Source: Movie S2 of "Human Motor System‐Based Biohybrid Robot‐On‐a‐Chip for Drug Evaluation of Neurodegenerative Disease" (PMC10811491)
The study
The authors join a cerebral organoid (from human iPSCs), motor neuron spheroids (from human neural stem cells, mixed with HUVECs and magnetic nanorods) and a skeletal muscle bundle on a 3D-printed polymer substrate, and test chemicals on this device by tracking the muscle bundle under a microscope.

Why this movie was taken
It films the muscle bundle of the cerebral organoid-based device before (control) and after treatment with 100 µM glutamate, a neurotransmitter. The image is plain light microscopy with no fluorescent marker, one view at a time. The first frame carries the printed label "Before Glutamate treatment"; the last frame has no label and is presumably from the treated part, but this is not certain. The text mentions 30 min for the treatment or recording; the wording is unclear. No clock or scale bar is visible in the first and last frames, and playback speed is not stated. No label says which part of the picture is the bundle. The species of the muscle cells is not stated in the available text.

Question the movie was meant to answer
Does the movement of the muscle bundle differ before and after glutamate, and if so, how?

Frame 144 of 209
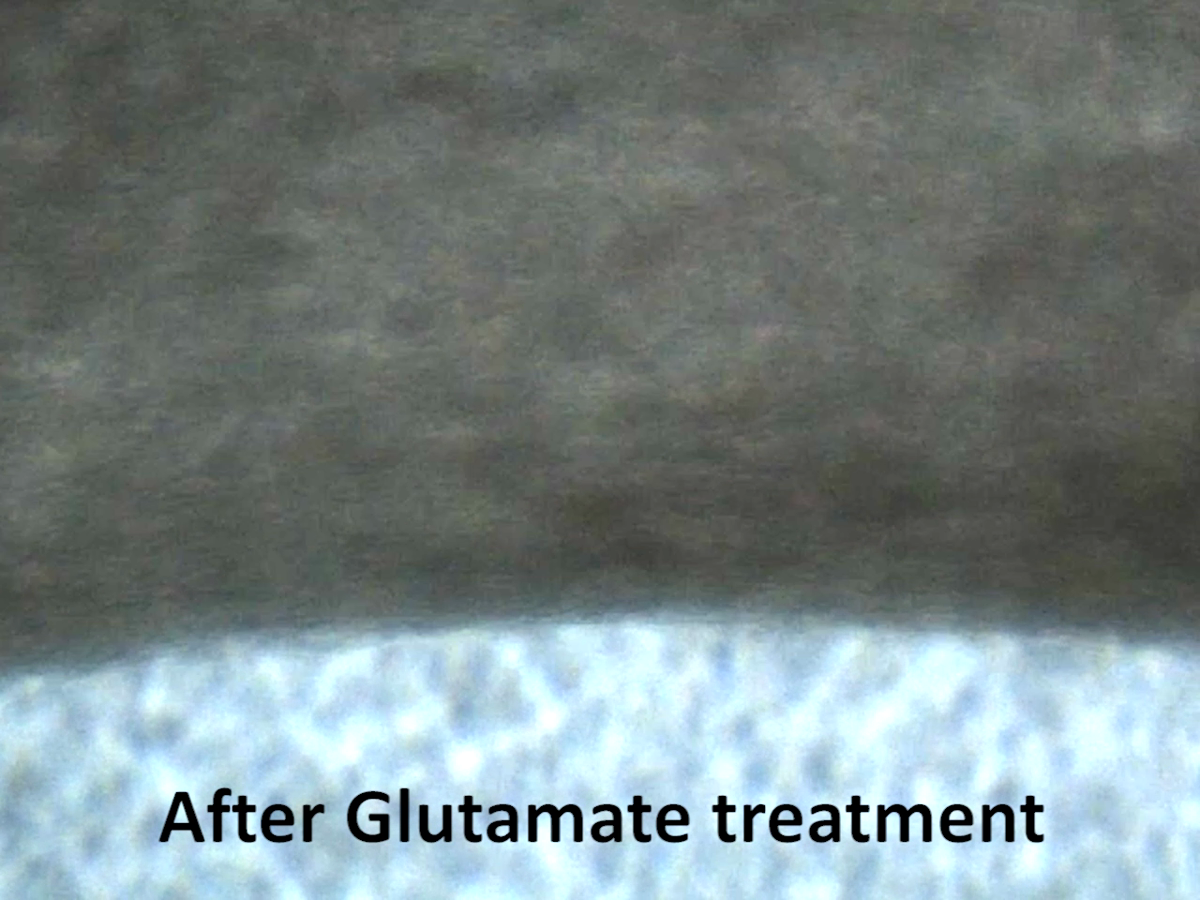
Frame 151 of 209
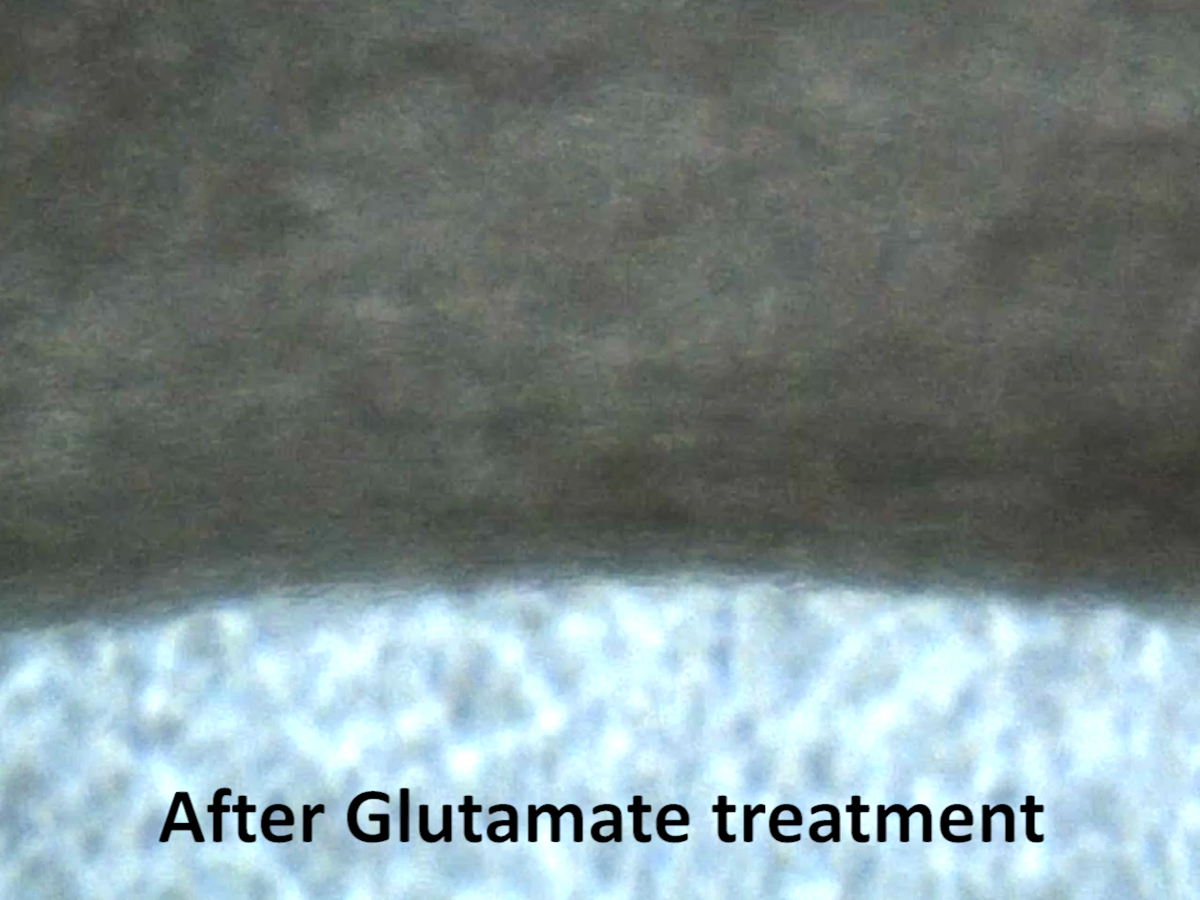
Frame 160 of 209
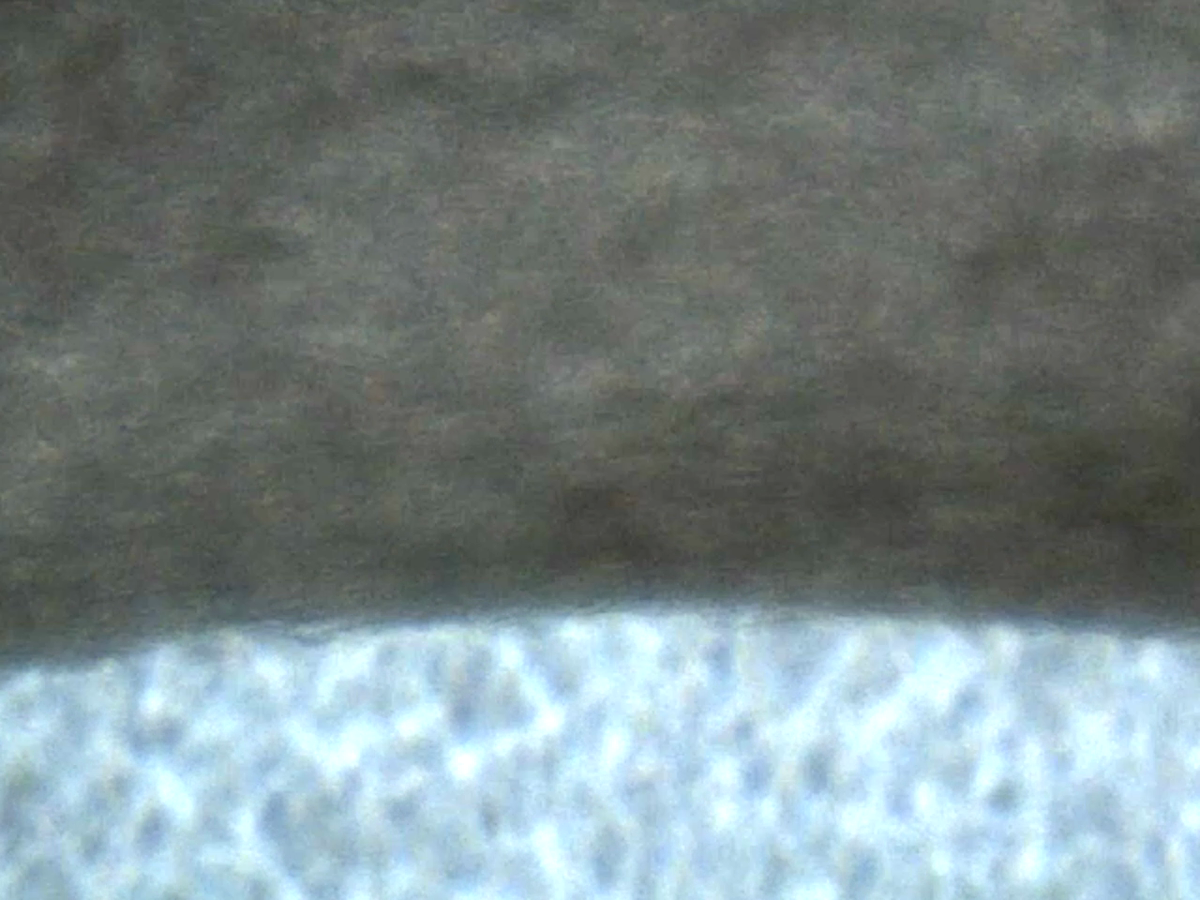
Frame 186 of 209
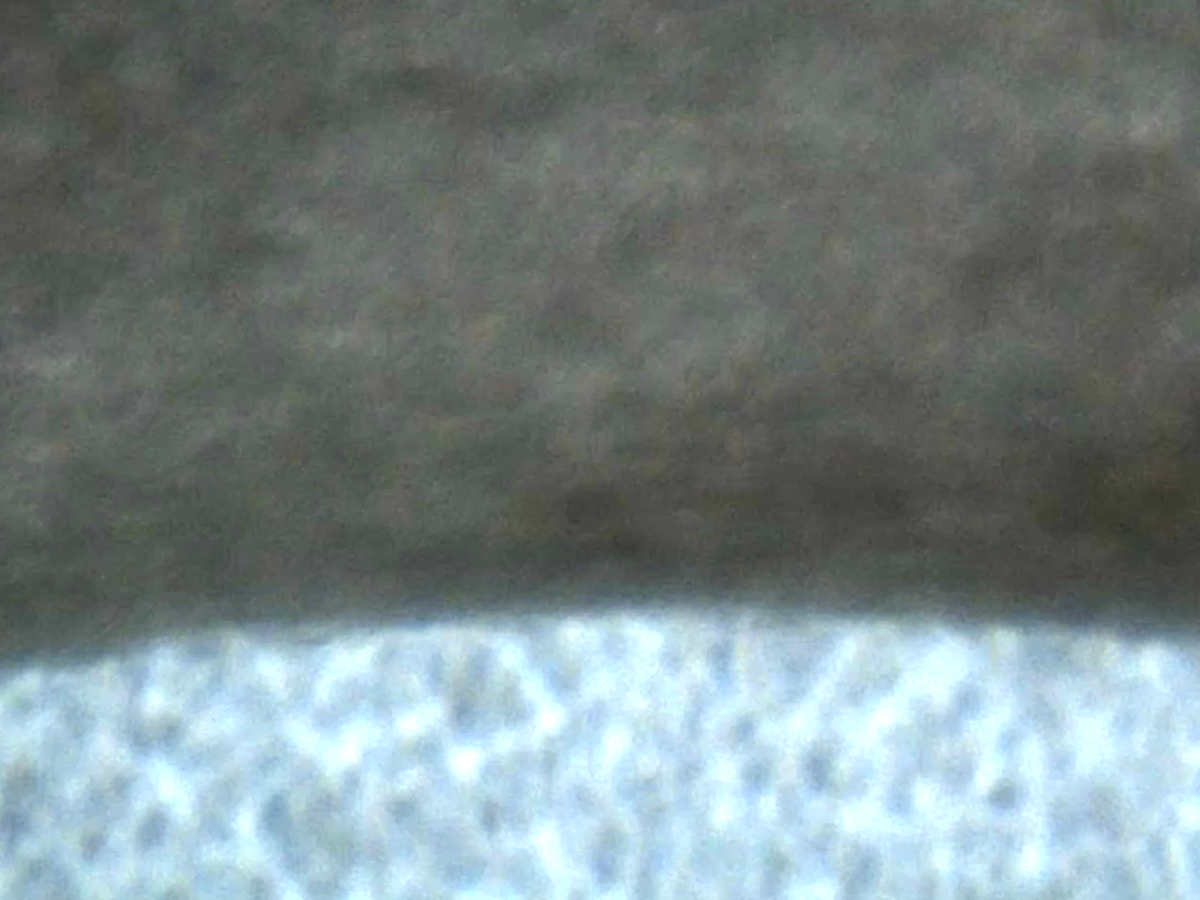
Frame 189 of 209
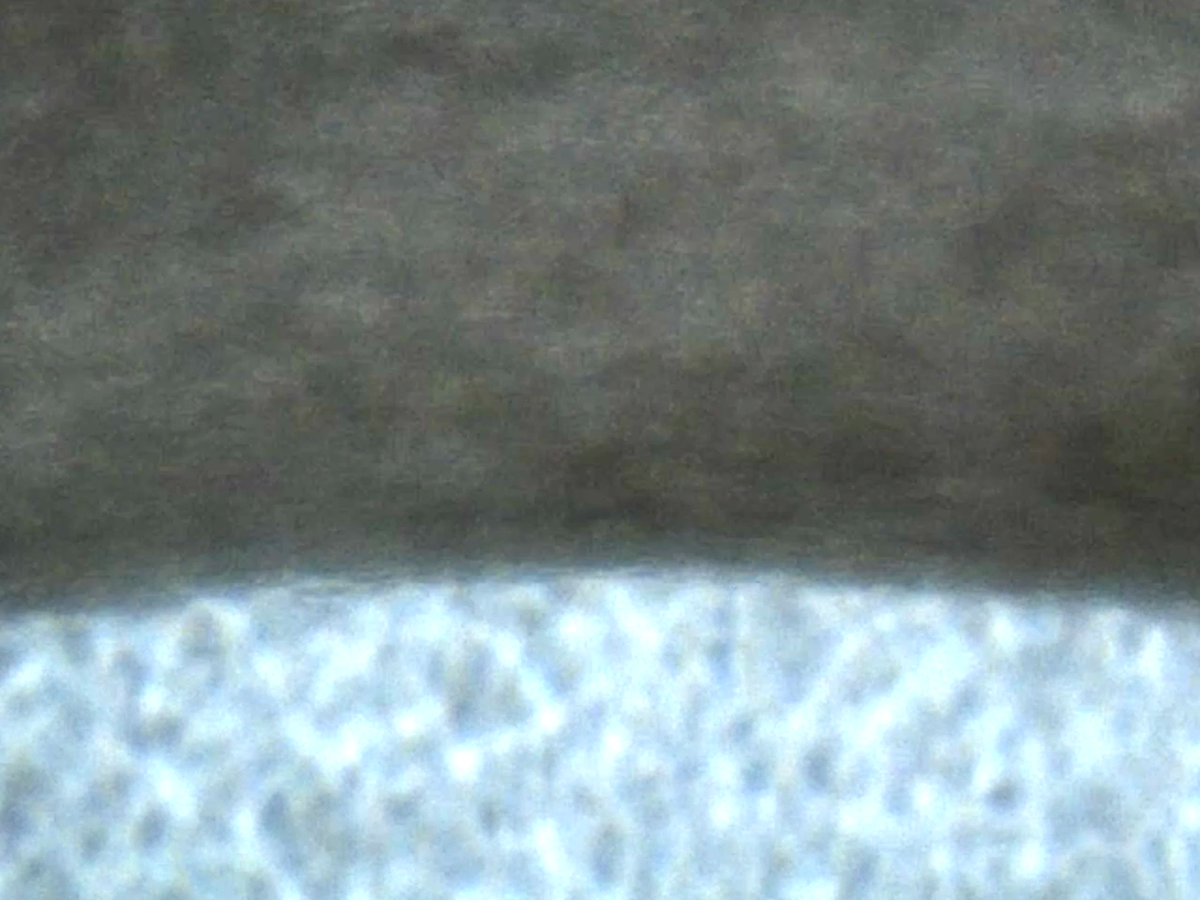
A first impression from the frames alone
Outward strokes may keep a near-regular interval that switches in about a 2:1 ratio. Seen: outward positions fall near frames 144, 150, 154, 160, 166, 171 and 177 (gaps of 4 to 6 frames), then 177, 180, 183 and 186 (gaps of 3), then 192 and 195, then 202, 205 and 208 (again 3). My notes called this bunching, but the gaps look like one interval of about 5 to 6 frames and one about half as long. Inference: a pacemaker-like drive could be followed one-to-one at some times and with every second beat dropped at others, or the neurons could move between two burst rates. A rhythm this even would be less expected from random independent myotube twitches. Main alternative: a faster steady motion, biological or mechanical, is being aliased. Only two new images arrive in every three stored frames, so a 3-frame gap is the shortest alternation the film can show.

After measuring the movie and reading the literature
Apparent beat-skipping is mostly too few pictures
In this one film the glutamate-treated muscle really jerks over and over, perhaps partly in rhythm, but the apparent switch between a slow beat and one twice as fast is best explained by pictures taken too rarely to follow the jerks and by counting some small jerks while skipping others.

A muscle bundle driven through motor neurons could move in two ways: independent twitches would be irregular, while a shared neural drive could move the bundle in rhythm. The first reader saw rhythm with a twist, beats dropped in a 2:1 ratio. The decisive test, fast filming with neural recording, cannot be made from this file, so what drives each stroke is untested.

The strokes are real in this one device. The border lies outward at 15 of 15 listed positions, mostly by 20-40 pixels, internal patches move with it, and the background stays fixed. Motion before glutamate is about five times smaller. Three stretches each look periodic, but windows were chosen afterwards and leave-one-out supports two of three. No single rhythm fits the whole treated part. Shared rhythm is likely, not proven.

The 2:1 switch does not hold. Strokes at 147 and 163 were left out although as large as those counted at 202 and 208. With one threshold, short gaps occur in both halves. No change point appears at any of five thresholds or in the reader's own list, though the same test found 97% of simulated clean switches; at the highest threshold a long-then-short look remains, on ten gaps, P 0.17. Repeated irregular switching was not tested. The short gap is two distinct images, the smallest possible, and 13 of 13 large strokes from 144 last one image. Pulse trains with no dropped beats gave both gap classes in 50-81% of simulations.

The levodopa movie is the telling comparison. Its ten large strokes are separated by 9,4,9,4,9,5,4,4,5 images, a convincing 2:1. Yet small strokes sit at the missing places, and all fifteen fall on one period of 4.40 images. Brief strokes caught at changing phases can produce this. Against this, equal pulses predict stroke heights only moderately (r 0.55), so true weak-strong alternation remains open.

The paper plots a 30-second glutamate trace. Its 59 gaps, read by eye, fall on multiples of a sixth of a second: 28, 16 and 12 gaps of 2, 3 and 4 steps and 3 longer, not two clusters. Organoid recordings under glutamate show spike shape, not timing. No statement on rhythm or frame rate was found.

Rhythmic contraction under glutamate is known: a rat spinal cord-muscle device contracted more regularly, 2.11 to 1.59 Hz. Nothing new is established here.

I conclude that the two-interval switch is most likely coarse sampling plus uneven counting (about 75%). A changing burst rate (12%) and true beat dropping (6%) remain possible. At this film rate, beat intervals cannot be read.

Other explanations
1. A true change of burst rate without 2:1 locking: about 12%. For: three stretches with different best periods; long-then-short look at threshold 620. Against: no significant change point at 5 of 5 thresholds; middle stretch fails leave-one-out; aliasing leaves the rate ambiguous.
2. True 2:1 following, or dropped or alternating beats: about 6%. For: 147 and 163 are small strokes midway between large ones; unequal heights in movie 3 not fully predicted by sampling. Against: nothing rises at 157 or 174; 3-image gaps exist; no clean switch. The change-point test has power for one clean switch, not for repeated irregular switching.
3. Independent random twitches: about 6%. For: interval CV does not differ from shuffles; simulated random pulses give both gap classes in 38% of runs. Against: lag-1 anticorrelation -0.49 (P <0.001), though a fast return after each stroke would also give this; bundle moves as one (r 0.97 or more).
4. Stage or camera shake: about 1%. Against: background fixed while the bundle moves tens of px.
External pacing cannot be tested; the passages read mention no stimulator in these recordings.

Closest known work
Nearest: PMC7190368 (opened): rat spinal cord-muscle bioactuator; 300 µM glutamate makes contractions more regular, 2.11 to 1.59 Hz, variance 10.67% of baseline, ascribed to a pattern generator. Same: rhythmic contraction of a muscle construct under glutamate. Differs: intact spinal cord; no 2:1 switch in passages read. What is left as new: nothing established, since the 2:1 switch did not hold up.
PMC6444989 (opened): motor neuron-muscle rings; 200 to 400 µM glutamate raises twitching from 1.08 to 1.33 per s, filmed at 5-10 frames/s. No interval switching in passages read.
PMC7064368 (opened): neuron-muscle co-culture, synchronous bursts; no beat dropping in passages read.
PMC12499486 (opened): same style of device, light-driven, 30-s recordings; no contraction-interval analysis in passages read.
PMC8886216 (opened): beating-cell video analysis; names low frame rate as a limitation.
A search for 2:1 block in engineered skeletal muscle gave no match.

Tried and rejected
One rhythm for the whole treated part (P 0.165; 0.22). One drifting pulse train from 144 (R2 0.48, P 0.013, a check: allowed, drift searched). Sinusoid from 144 on (P 0.115; leave-one-out R2 -0.15). All strokes on one two-image grid (13 of 17, P 0.12-0.17). Single change point in intervals (0 of 5 thresholds). Motion blur as a clue to stroke speed: texture weaker in outward frames (0.52 vs 0.58), border steepness unchanged, inconclusive. Matching the movie to the Fig 6b trace was not attempted numerically. A check returned nothing and was rerun as a check.

